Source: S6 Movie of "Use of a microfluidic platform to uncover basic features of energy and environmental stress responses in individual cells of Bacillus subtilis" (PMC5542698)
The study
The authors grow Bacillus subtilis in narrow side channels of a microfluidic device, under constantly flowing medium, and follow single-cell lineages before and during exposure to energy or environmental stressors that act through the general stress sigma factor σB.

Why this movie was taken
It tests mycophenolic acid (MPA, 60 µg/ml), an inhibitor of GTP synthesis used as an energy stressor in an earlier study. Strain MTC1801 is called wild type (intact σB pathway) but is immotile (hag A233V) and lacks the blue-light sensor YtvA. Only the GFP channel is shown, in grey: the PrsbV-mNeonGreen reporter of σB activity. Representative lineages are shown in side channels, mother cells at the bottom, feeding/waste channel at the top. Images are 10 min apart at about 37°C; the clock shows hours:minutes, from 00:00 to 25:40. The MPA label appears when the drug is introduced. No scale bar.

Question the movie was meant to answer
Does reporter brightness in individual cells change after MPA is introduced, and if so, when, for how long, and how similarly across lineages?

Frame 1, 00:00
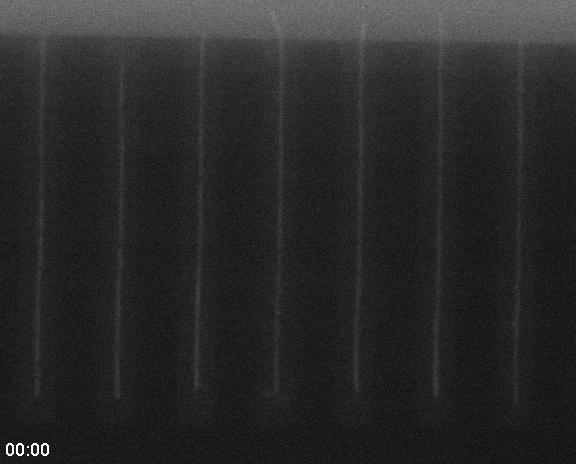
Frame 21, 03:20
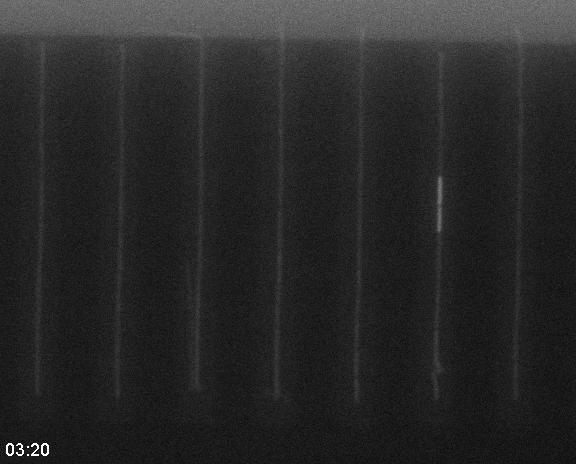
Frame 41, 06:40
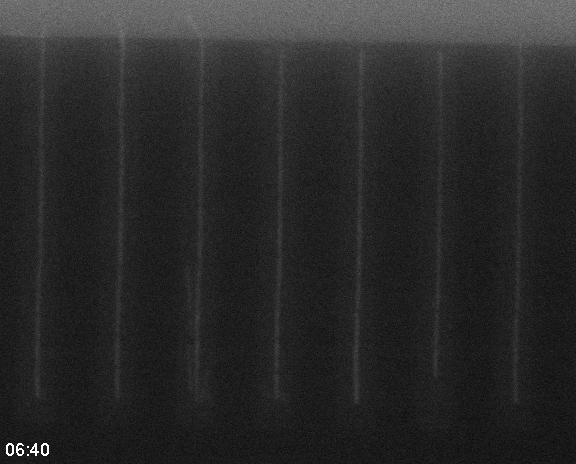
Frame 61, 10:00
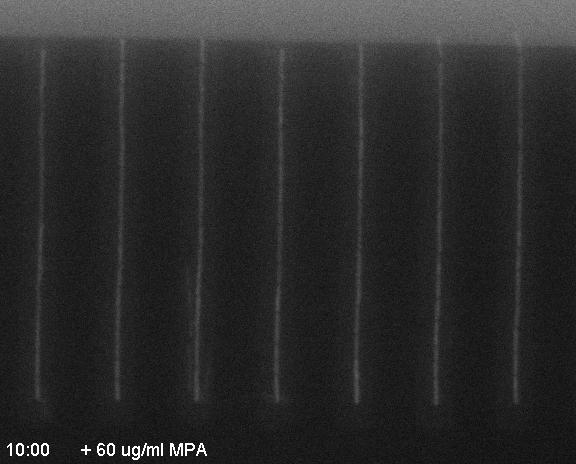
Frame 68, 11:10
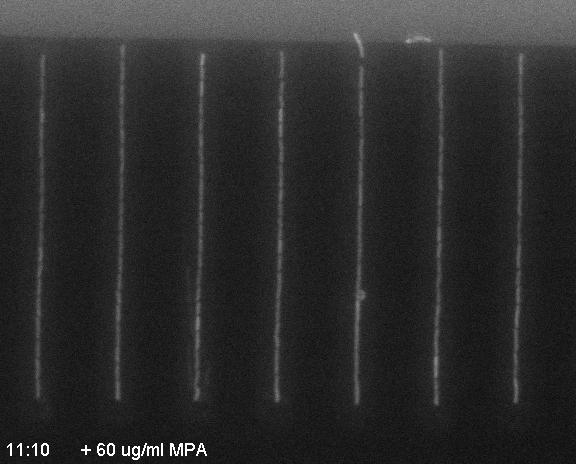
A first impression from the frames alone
Cells in a spontaneous sigma-B pulse seem to pause growth, then resume as it fades. Seen: the sixth lineage's bright pair lengthens by only about a third in 30 min while the file below grows about 2.5-fold. In the second lineage, the bright mother-end stretch is of similar length at 04:20 and 05:00, and is clearly longer by 05:50 as the signal falls. Inference: sigma-B activity may restrain growth temporarily, or a brief growth or energy fault may trigger sigma-B. A bright boundary is not necessarily a cell boundary, so the second case is weaker.

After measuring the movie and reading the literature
Two glowing bacteria slowed; other glowing cells varied
In unstressed Bacillus, one glowing pair of cells almost stopped growing and was carried away before any recovery, and one glowing mother cell slowed briefly and recovered, but glowing cells in other movies ranged from full-speed growth to complete arrest, so whether the stress response slows growth, or failing growth sets off the response, remains untested.

Cause could not be tested: these movies have one reporter channel, 10-min frames, and no strain or treatment that switches sigma-B on or off independently of growth. What can be tested is whether the two named events slowed. Both did (2 of 2), but neither resumed 'as the signal faded' (0 of 2).

In lane 6 a bright cell that was dividing lengthened by 32% in 40 min, with each step smaller than the last, while the file beneath grew 3.7-fold, doubling every 21 min. It left the channel at its slowest, so recovery was never seen. Extrapolation suggests that it was slow already when dim.

In lane 2 the matching lengths at 04:20 and 05:00 mislead. The mother grew, divided and grew back between them; the frames were about one cycle apart. A real but brief slowdown remains, from about 0.32 to 0.13-0.18 per 10 min as it brightened, with growth back near 0.3 before the glow had fallen far.

Elsewhere the picture is mixed. In RsbRC-only mutants in 1% ethanol, 0 of 53 well-fitted tracks were near arrest, and the 23 brightest grew at a median of 0.287 per 10 min. That shows strong reporter signal need not slow growth in that strain and condition. It does not show the same for wild type: usable wild-type tracks were slow in 1 of 1 (S1), 4 of 5 (S2) and 3 of 19 (S7), most of them faint. Three bright mother-end cells that stopped elongating vanished abruptly (3 of 3 followed, in S1, S2 and S16), but none was an unstressed wild-type cell before drug. One of them, in S16, brightened while still growing at 0.291 and arrested afterwards, against a fault-first order.

The authors state that spontaneous cell death was associated with spurious reporter peaks that they curated out, and that pulsing cells under ethanol grew and divided normally by eye, with average slowing under stress (S6 and S9 Figs). In E. coli, pulse-linked slowing is established for RpoS over thousands of peaks; that is the nearest known result.

I favour a mixture of ordinary pulses and cells with failing growth, at about 0.45, with sigma-B restraint (0.2) and a reversible fault (0.2) both open. Left as new are two measured events in one movie. Uncurated pre-stress lineages in the red channel, aligned on pulse onset and scored for later death, would decide.

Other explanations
1. Sigma-B activity itself restrains growth (first reader; burden view of the paper). About 0.2. For: 2 of 2 events in this movie slow while the signal rises; S16 lane 5 brightened before arrest; wild-type S1/S2 tracks mostly slow. Against: 0 of 53 S16 tracks near arrest despite strong signal; lane 6 probably slow before visible rise, though reporter maturation delay weakens that ordering.
2. A brief growth or energy fault triggers sigma-B and resolves without damage. About 0.2. For: lane 2 slows, recovers, and only then does signal fall. Against: one event; onset order unresolved; lane 6 did not resolve in view.
3. Less dilution alone makes slow cells bright. About 0.1 as whole cause. For: it must contribute. Against: integrated excess signal rose 2.5-fold (804 to 1990) while length rose 1.3-fold in lane 6; without a basal synthesis measurement this is not a full exclusion. Lane 2 level rose about three-fold with only partial slowing.
4. Measurement artefact. About 0.05. For: it does explain the equal lengths the reader saw in lane 2 (frame sampling about one cycle apart). Against for lane 6: sharp edges, constant width, steady expulsion by the file below; a slight buckle below shows compression but no jam.

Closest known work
Nearest: PMC6297224 (opened, keyword passages): E. coli RpoS pulses in a mother machine, growth rate and RpoS activity strongly anti-correlated near zero lag (3378 peaks, 507 wild-type mother cells), modelled as mutual inhibition. Same: a stress-regulator pulse accompanied by slowing in unstressed cells. Differs: species, regulator, scale and a perturbation test. Left as new: only 2 measured B. subtilis events, without cause.
PMC5542698 (source, opened): reports death-associated peaks, and average slowing under stress; does not, in passages read, measure elongation during spontaneous wild-type pulses.
PMC10431680 (opened by word search): sigma-B pulsing dynamics; the growth and death words hit only a reference.
PMC10900884 (opened by word search): sigma-B response profile and strain fitness by competition, not single-cell elongation.
PMC7031267 (opened by word search): sigma-B pulses in biofilms; only a reference-list hit.
PMC13729185, PMC12403567 (abstract openings only): Bacillus growth arrest, lysis or death; leads, not tests.

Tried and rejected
Missing tests, first: a sigma-B-null or induced strain, the red constitutive channel for cell outlines, later fate of lane 6, and a matched unstressed wild-type set of pulses could not be run from these GFP movies; order of slowing and activation cannot be settled at 10 min.
The first tracker was too strict (1-4 tracks in five movies) and was loosened. It recovered the lane 6 pair (0.21) and arrested S2 and S16 objects, so it can see slowing. It does not see faint cells, so it is a brightness-selected sample. Over 80 pooled tracks, contrast and growth ratio were not significantly correlated (Spearman -0.16, p 0.16); weighted to S16, so not evidence about wild type.
Length/file ratio has a baseline near 1.2 in S16, probably dead-end position error, so raw rates were preferred. S2 lanes 6 and 8 slow tracks are faint and not securely single cells (a check picture); S2 lane 8 f22-25 and lane 2 f30-34 (-0.03 and 0.11) are pre-drug and slow, so they go against normal-growth pulses if real. Pre-drug S7 tracks ranged 0.166 to 0.355 (lanes 1, 3, 4). S4 lane 4 bright mother-end pulse (f22-30) appears to grow, but by eye only. Swelling as a damage mark in lane 6 was tested and not found.

